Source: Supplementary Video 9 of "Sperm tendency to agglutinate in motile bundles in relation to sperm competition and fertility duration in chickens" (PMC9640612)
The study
The authors collect semen from roosters of two strains, Sharkasi (naked neck) and Dandarawi (normally feathered), and compare how the sperm swim and whether they stay single or attach to one another. They also study sperm competition and how long hens stay fertile after insemination.

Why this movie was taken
It belongs to a series in which semen was extended with Lake and Ravie diluent at rates from 1:1 to 1:200 (v:v) to test the effect of dilution. According to the text, this one shows Dandarawi semen at 1:80. It is a single-panel view by phase contrast microscopy, with no stain or fluorescent marker, so colour carries no information. The study's sperm videos were recorded at 30 frames/s; the playback speed, magnification and scale of this file are not stated, and no clock or scale bar is visible in the frames supplied. The file ends on a logo of the video-cutting software, which is not data.

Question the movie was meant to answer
At this dilution, how are Dandarawi sperm arranged, and do they move?

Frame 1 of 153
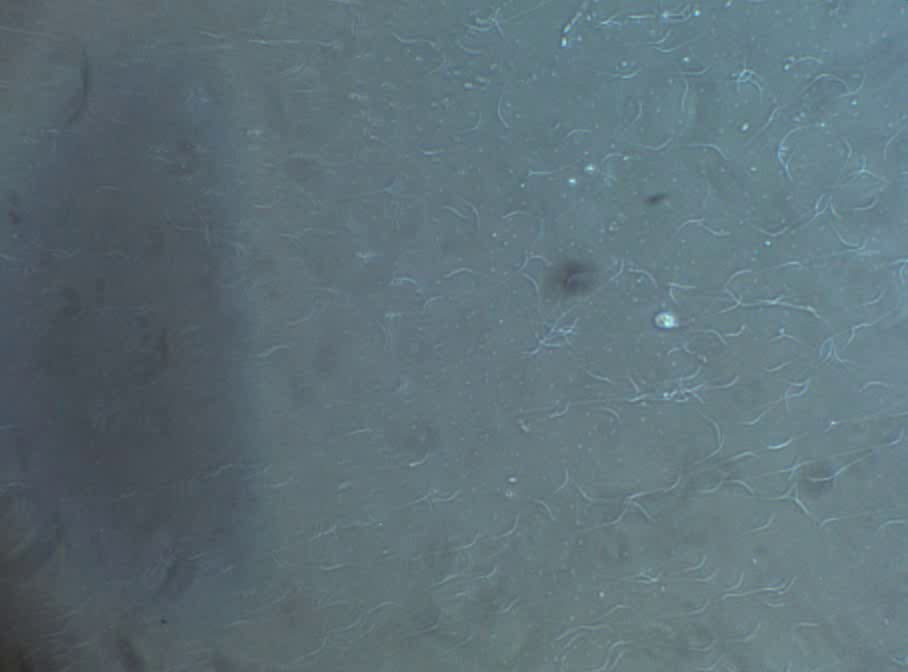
These are rooster sperm, thread-like cells in which a slender, slightly curved head carries the acrosome and condensed DNA, a short midpiece holds the mitochondria, and a long flagellum drives swimming. In the flagellum, dynein motors burn ATP to slide microtubules and send bending waves along the tail. In fowl generally, sperm gain motility on leaving the male tract, and temperature, calcium and bicarbonate tune it. Extending semen 1:80 spaces the cells and thins the seminal plasma, so the test is whether Dandarawi sperm still associate, and still swim, when encounters are rarer and plasma factors scarcer.

At the start, most sperm lie separately. The brighter curved segments are probably heads with midpieces, because some continue into a fainter, straighter line several times longer that fits a flagellum; many tails are too faint to follow. Some cells meet in Y-shaped or star-like junctions and a few form small tangles, but no large bundle dominates. These contacts could be true adhesion, through heads, tails or surface coats, or chance crossings in a thin film; only cells that stay joined while moving would separate the two. Neighbouring sperm in places lie roughly parallel, which might reflect fluid drift or shared swimming direction. The large refractile round body is probably a non-sperm cell or debris. Bent cells alone do not prove beating, so motility is still open. Shading hides sperm along one side, so their apparent sparseness there is unreliable.

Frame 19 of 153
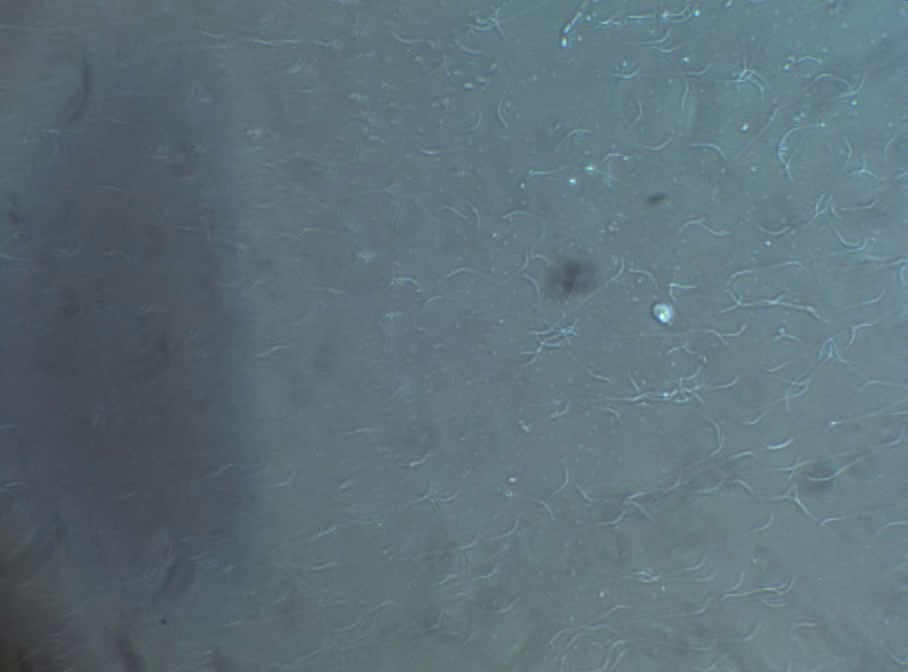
Most of the sperm are not swimming forward over this interval: single cells, Y-shaped junctions and the small tangles keep their places and nearly all of their curvature. At the recording rate of 30 frames/s this span is about 0.6 s, if playback is unaltered, long enough for vigorous fowl sperm to shift visibly. A few cells are active, however. Beside an anchored pair in the open ground between the small tangle and the shaded region, a blurred, fan-shaped thread begins to sweep from side to side, and a second one flickers nearer the shading. Near the edge of the field beyond the forked junction, a short bright cell swings about without yet going far. Such rapid sweeping suggests that dynein is driving a beating flagellum in these cells, while the others are inactive, beating too weakly to rock their heads, or stuck to the glass. At a forked junction to the right of the round body, the outlines change slightly, which may be weak flexing.

The round body shifts a little and turns, mostly early on, while most of its neighbours stay fixed, so bulk drift of the whole field is not the cause. Local fluid motion or a nudge from a tail is possible. The parallel alignment is more likely left from spreading the sample than a shared swimming direction. Since the joined cells hardly move, adhesion is still untested.

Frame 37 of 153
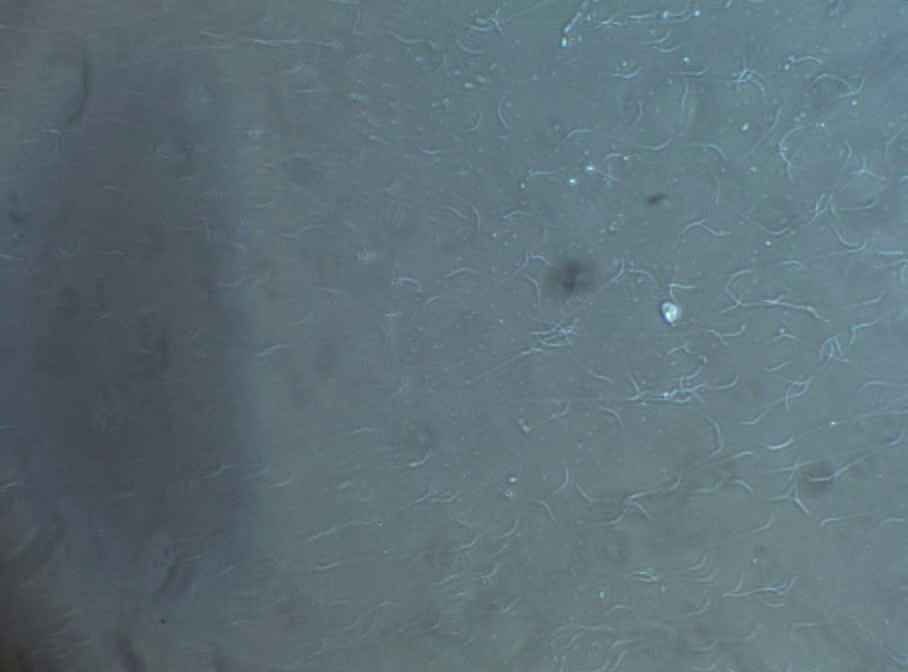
A few Dandarawi sperm are now swimming, while most stay where they are. The sweeping cell leaves the anchored pair and advances about two-thirds of a head length in 0.6 s, alternating between a sharp slender thread and a blurred fan as it swings from side to side. That is what a head rocked by a beating flagellum would look like, so dynein is working in this cell and the diluted medium permits travel. The second cell, nearer the shading, shows the same flicker and turns on a tight curve. The bright cell near the edge of the field beyond the forked junction breaks out of its local swinging and moves toward the edge, bending as it goes.

Single cells and Y-shaped groups otherwise hold their places. At the forked junction to the right of the round body, the arms shift from a spread fork to a more closed, loop-like outline, and at the small tangle to the lower left of the body some arms draw out into a long, fine tail. These slower changes are probably weak bending in cells held by neighbours or the glass.

The round body creeps away from the tangle and turns as it goes, passively as far as can be seen. Slow local flow or an unseen tail could carry it.

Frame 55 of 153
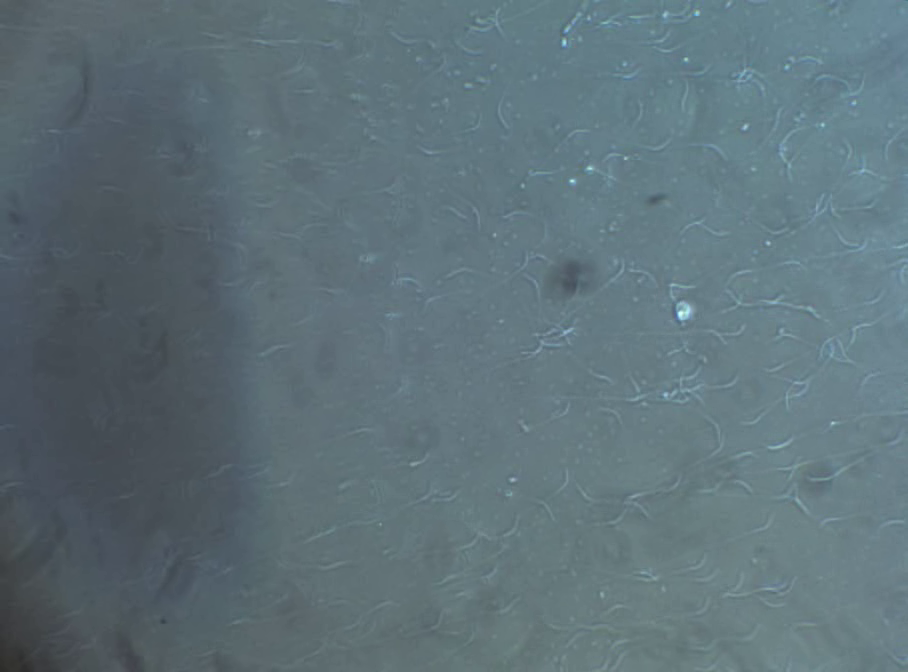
Most Dandarawi sperm are still held in place, but the few motile ones keep travelling. The cell that left the anchored pair advances another two-thirds of a head length or so, passing over an anchored sperm in its path without catching on it. The cell nearer the shading completes its turn and speeds up, now covering a similar distance in roughly the opposite direction to its start. The bright cell beyond the forked junction reaches the edge of the field with a faint tail trailing behind it. Self-propelled cells moving on separate, partly curved paths among stationary neighbours cannot be explained by fluid carrying everything one way.

The round body moves slowly at first, then at a steady pace, continuing in the same direction and turning. It covers less ground than the swimmers and shows none of their side-to-side flicker. The bent sperm just above it keeps its position and shape as the body slides past, so that cell is neither towing nor visibly pushing it. The smooth path favours slow local flow, although unseen tails remain possible.

Elsewhere activity stays local. In the small tangle near the dark out-of-focus patch, the arms shift and a long tail fades from view while the cluster keeps its place. The forked junction right of the body changes only slightly, but the curved sperm just below it bends more steeply around mid-interval, then partly relaxes.

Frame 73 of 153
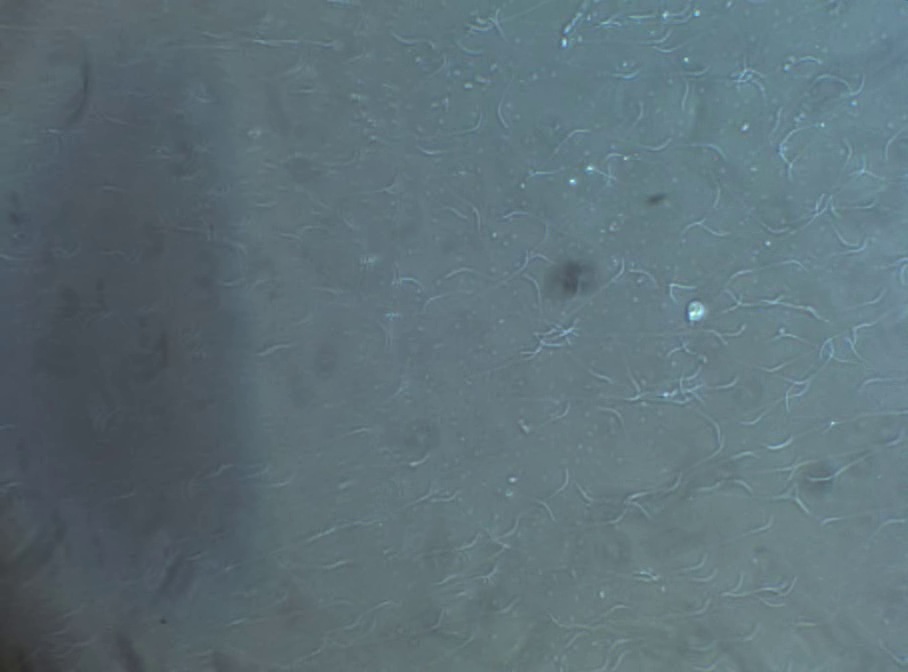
Most Dandarawi sperm remain anchored, the two swimmers in the open ground keep beating forward, and one grouped cell changes its contacts. At the forked junction right of the round body, one arm separates from the tip of the fork and slides sideways, until its side lies against the bent sperm next door. The wider loop is therefore not a fork simply opening: the contact at the tip was loose enough to let go, and the moving cell met another at once. Its own flagellum probably pushed it, although slow flow cannot be excluded. The remaining arms stay where they were.

The swimmer that left the anchored pair advances rather more than half a head length, still alternating between a thread and a fan, and the one nearer the shading moves by a similar amount. The bright cell beyond the fork leaves the field early in the interval, its faint tail following. Beyond the bent sperm above the round body, a faint curved tail becomes clearer, through bending or tilting into focus.

The round body keeps gliding and turning at a fairly even pace, moving clear of the bent sperm toward the branched group. That sperm does not recoil or follow, so there is no sign of a tether between them. Nearby small granules stay put, so either they are stuck or any flow is local.

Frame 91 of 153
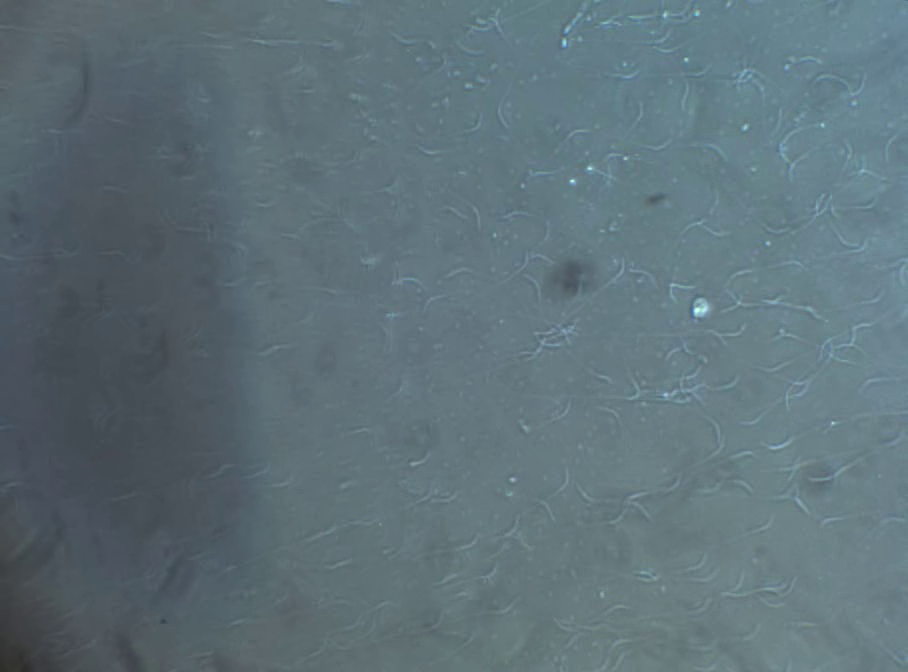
The Dandarawi cell that slid out of the forked junction now bridges two groups. At first it stays crossed against the neighbouring bent sperm, with a bright spot where they touch. Then, just past mid-interval, its free end swings back toward the fork within about 0.1 s and stays there, so that it spans the gap between fork and neighbour with its fainter tail trailing from the contact. Such a quick swing followed by a hold suits an active bend, or the sudden release of a bent cell, better than slow drift. Contacts can thus be lost and gained within a second or so, which is how sperm groups could be rebuilt, but crossing, entanglement and true adhesion would all look like this.

The swimmer that left the anchored pair covers another two-thirds of a head length or so and passes a second anchored sperm without staying attached. The one nearer the shading slows, still flickering, close to the pair that the first one left. Most other sperm go nowhere, and their steady outlines contrast with the blurred sweeping of the swimmers, so most probably are not beating vigorously.

The round body almost stalls for most of the interval, changing its internal pattern as if turning slowly, then steps forward near the end. That weakens a reading of even drift: brief sticking and release, or an unseen tail pushing it, deserve equal weight. The bent sperm behind it does not follow.

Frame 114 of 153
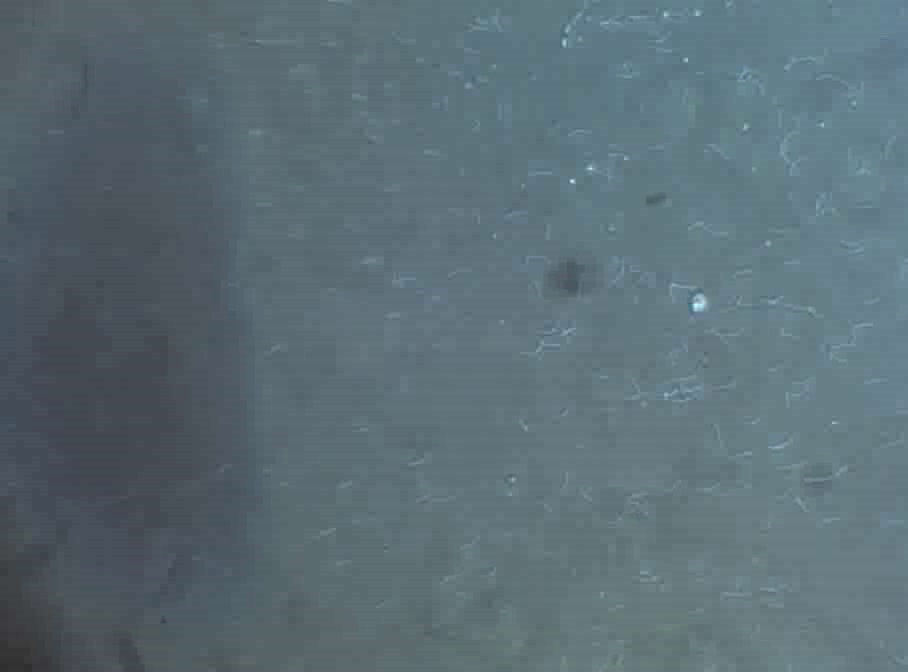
Most Dandarawi sperm stay anchored and at least one swimmer is still advancing for as long as the cells can be followed, which is about the first half of the interval. The cell that left the anchored pair gains another half head length and is now clear of the second anchored sperm, its head showing as a sharp, slender thread. The other swimmer keeps flickering close to the pair the first one left, with little further travel. The bridge between the forked junction and its neighbour holds, while the small tangle and the clustered group below the round body keep their places and nearly the same curvature. Dynein-driven motility is therefore present in a few cells and still not evident in most.

After that, from about 3.4 s, the picture becomes a degraded, held still. The sudden loss and shortening of sperm is not detachment, death or departure, and the sperm's stillness is not a stop in beating.

The round body drifts a short way before the hold, now up alongside the bent sperm rather than onward toward the branched group. This change of course further weakens steady one-way flow; local eddies, a brief hold on the glass or an unseen tail could explain it. The bent sperm does not follow. Adhesion versus entanglement remains unresolved.

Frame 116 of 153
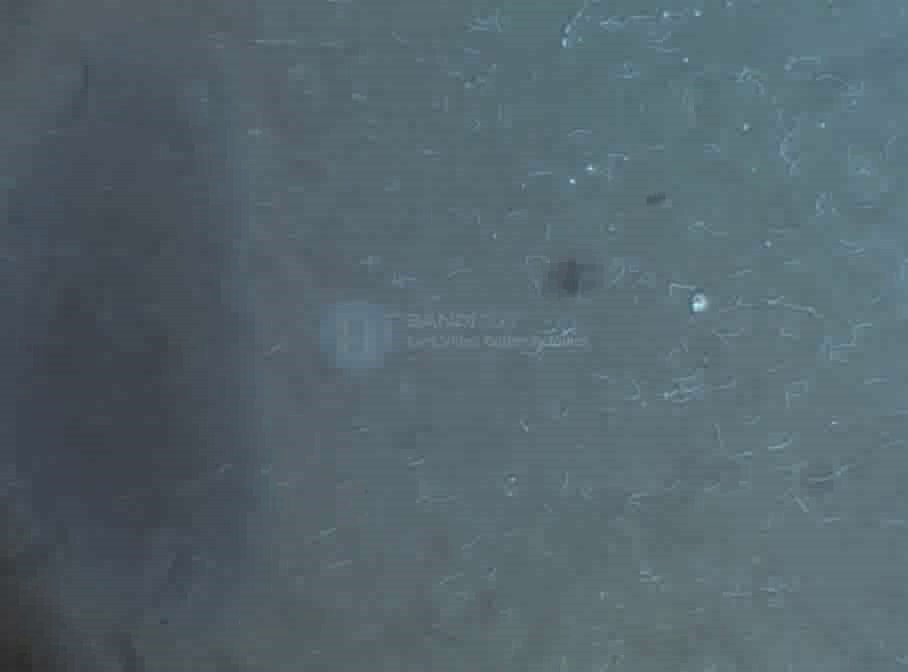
The Dandarawi sperm show no biological change here: single cells, the tangle below the dark patch, the clustered group and the round body beside the bent sperm all keep their places over two frames, about 0.07 s at the recording rate. The closing picture was already a repeated still before the logo began to fade in, so nothing can be read from this stillness; the halt of the swimmers and the round body is not a physiological pause. The overall dimming and the loss of faint tails come from the fade, not from sperm leaving or dying.

The usable record ended at about 3.4 s. At 1:80 it shows mostly separate sperm with some small groups, most of which persist although one cell changed its contacts. Most cells did not travel, but at least three swam, with the sweeping heads expected of beating flagella. The medium therefore permits dynein-driven swimming, and what stays open is why most cells did not swim: immotility, or being held by the glass or by each other. Whether grouped cells adhere or are merely entangled is also open.

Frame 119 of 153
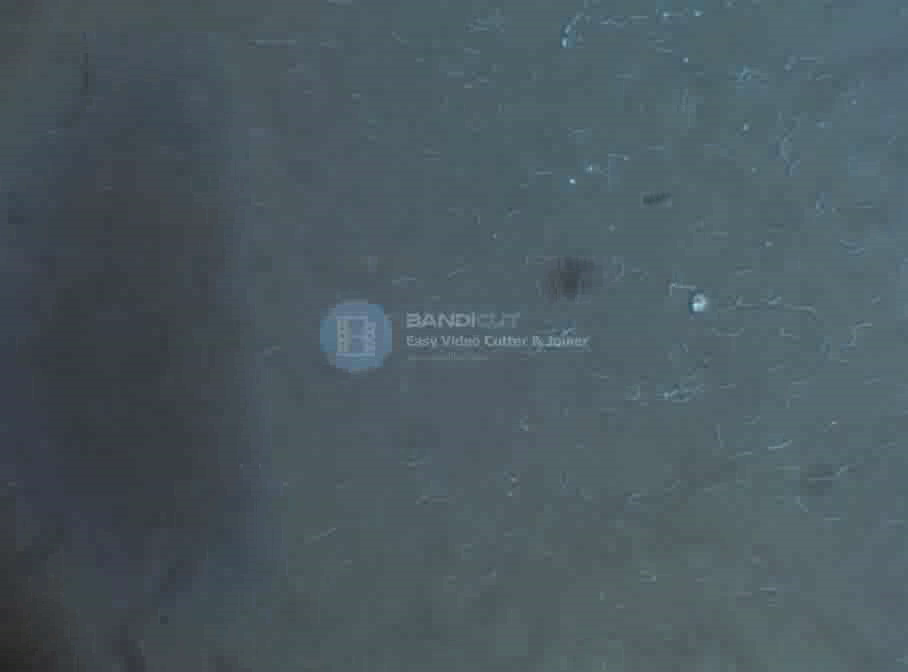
The Dandarawi sperm show no biological change over these three frames, about 0.1 s at the recording rate. The brighter cells, the clustered group below the round body and the round body itself all keep their places, while thinner flagella fade progressively across the field as the picture dims under the logo. That fading is a loss of contrast, not sperm detaching, dying or swimming away.

The round body, which had been drifting and turning, stays beside the bent sperm along with everything else. The closing picture is a held still, so its stillness says nothing about fluid flow or sticking. Nor does it mean that the swimmers have stopped beating; which cells were motile, and which were anchored, rests on the earlier, clearer frames.

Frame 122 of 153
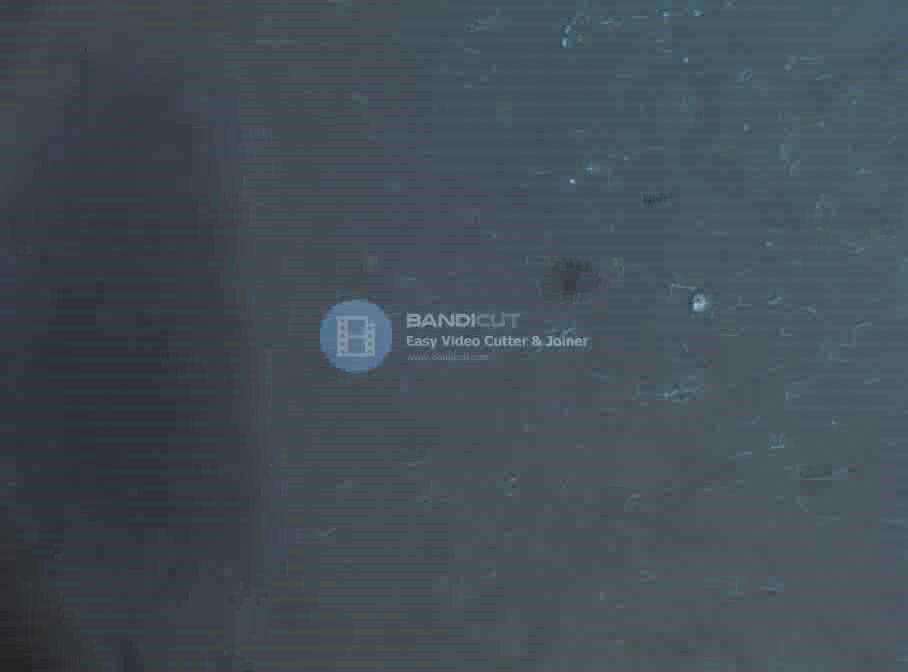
The Dandarawi sperm again show no biological change: over about 0.1 s at the recording rate, the clustered group below the round body, the brighter single cells and the round body beside the bent sperm all keep their places. Thin, isolated flagella keep disappearing while the densest parts of the groups persist. That order is what fading and compression would produce, because a single slender tail gives little phase contrast and overlapping cells give more.

The field therefore now looks richer in clusters and poorer in single sperm than it really is, and it should not be read as sperm gathering into groups or single cells leaving. The slightly altered outlines of the remaining threads cannot be taken as flagellar bending either. The arrangement at 1:80 is best judged from the early frames, where separate cells predominated.

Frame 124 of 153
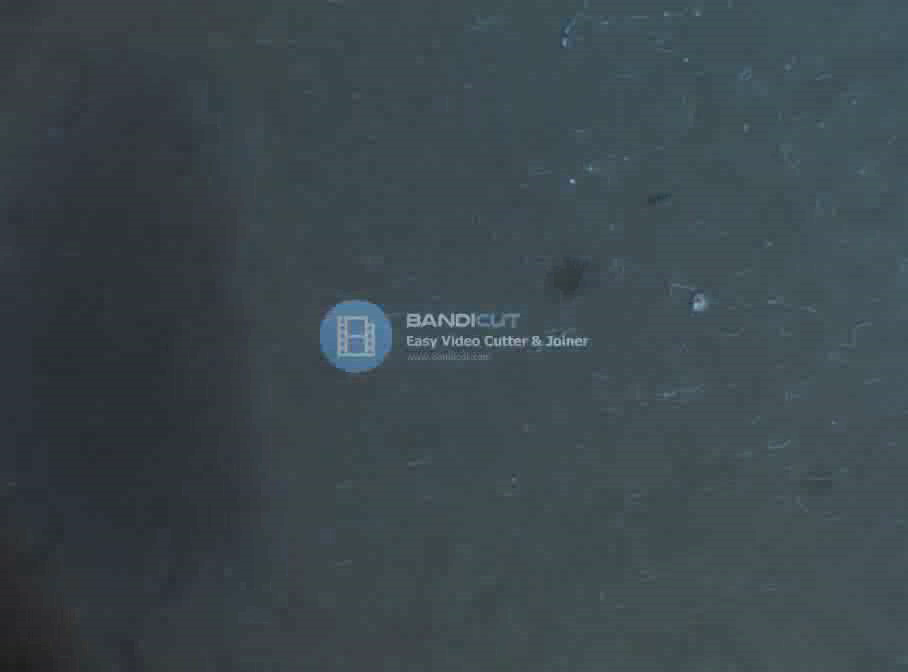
The Dandarawi sperm show no biological change over these two frames, about 0.07 s at the recording rate. The round body, the bent sperm beside it and the brighter cells that can still be made out keep their places. The clustered group below the round body now loses most of its threads as well, leaving a faint remnant where it lay. Cells that had held together through the clear frames are unlikely to come apart this fast without any of them moving away, so this is the closing fade and compression, not the group dispersing.

The previous note's warning that the field looks richer in clusters no longer holds, because groups and single cells are now both being lost. Nothing here bears on dynein activity, attachment to the glass or sperm-to-sperm adhesion.

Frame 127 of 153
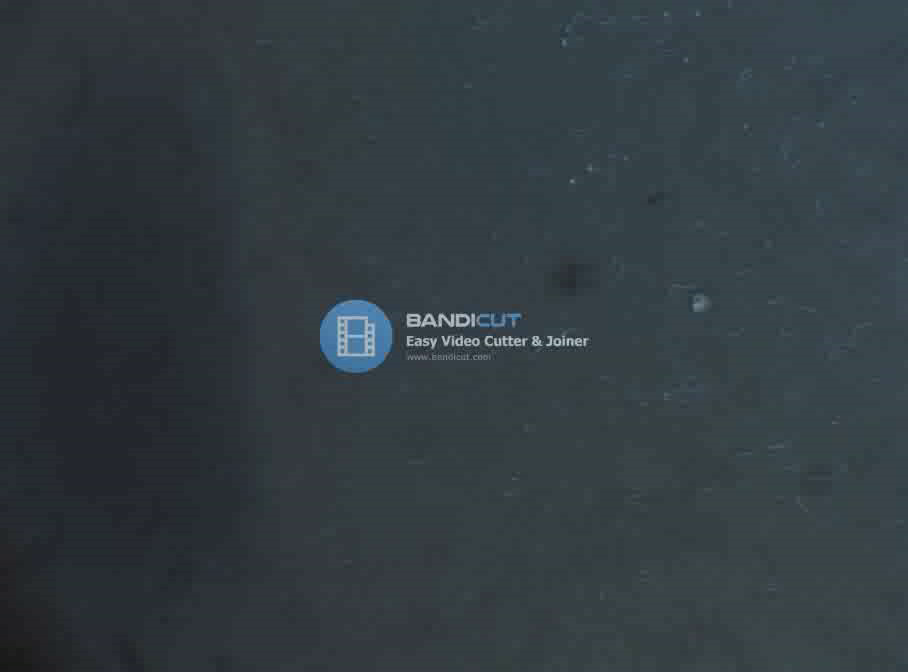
The Dandarawi sperm show no biological change over these three frames, about 0.1 s at the recording rate. The round body, the remnant of the bent sperm beside it and the point-like remains of other cells keep their places as the closing fade deepens. The bent sperm is reduced to a short streak and the clustered group below the round body to a faint spot, but neither moves first, so this is lost contrast rather than a tail straightening or a group breaking up.

The round body outlasts the flagella probably because it is thicker and more refractile than a single tail, so its survival says nothing about the sperm's condition. With most tails no longer traceable, these frames cannot show whether dynein is bending them, or whether cells are held by each other or by the glass.

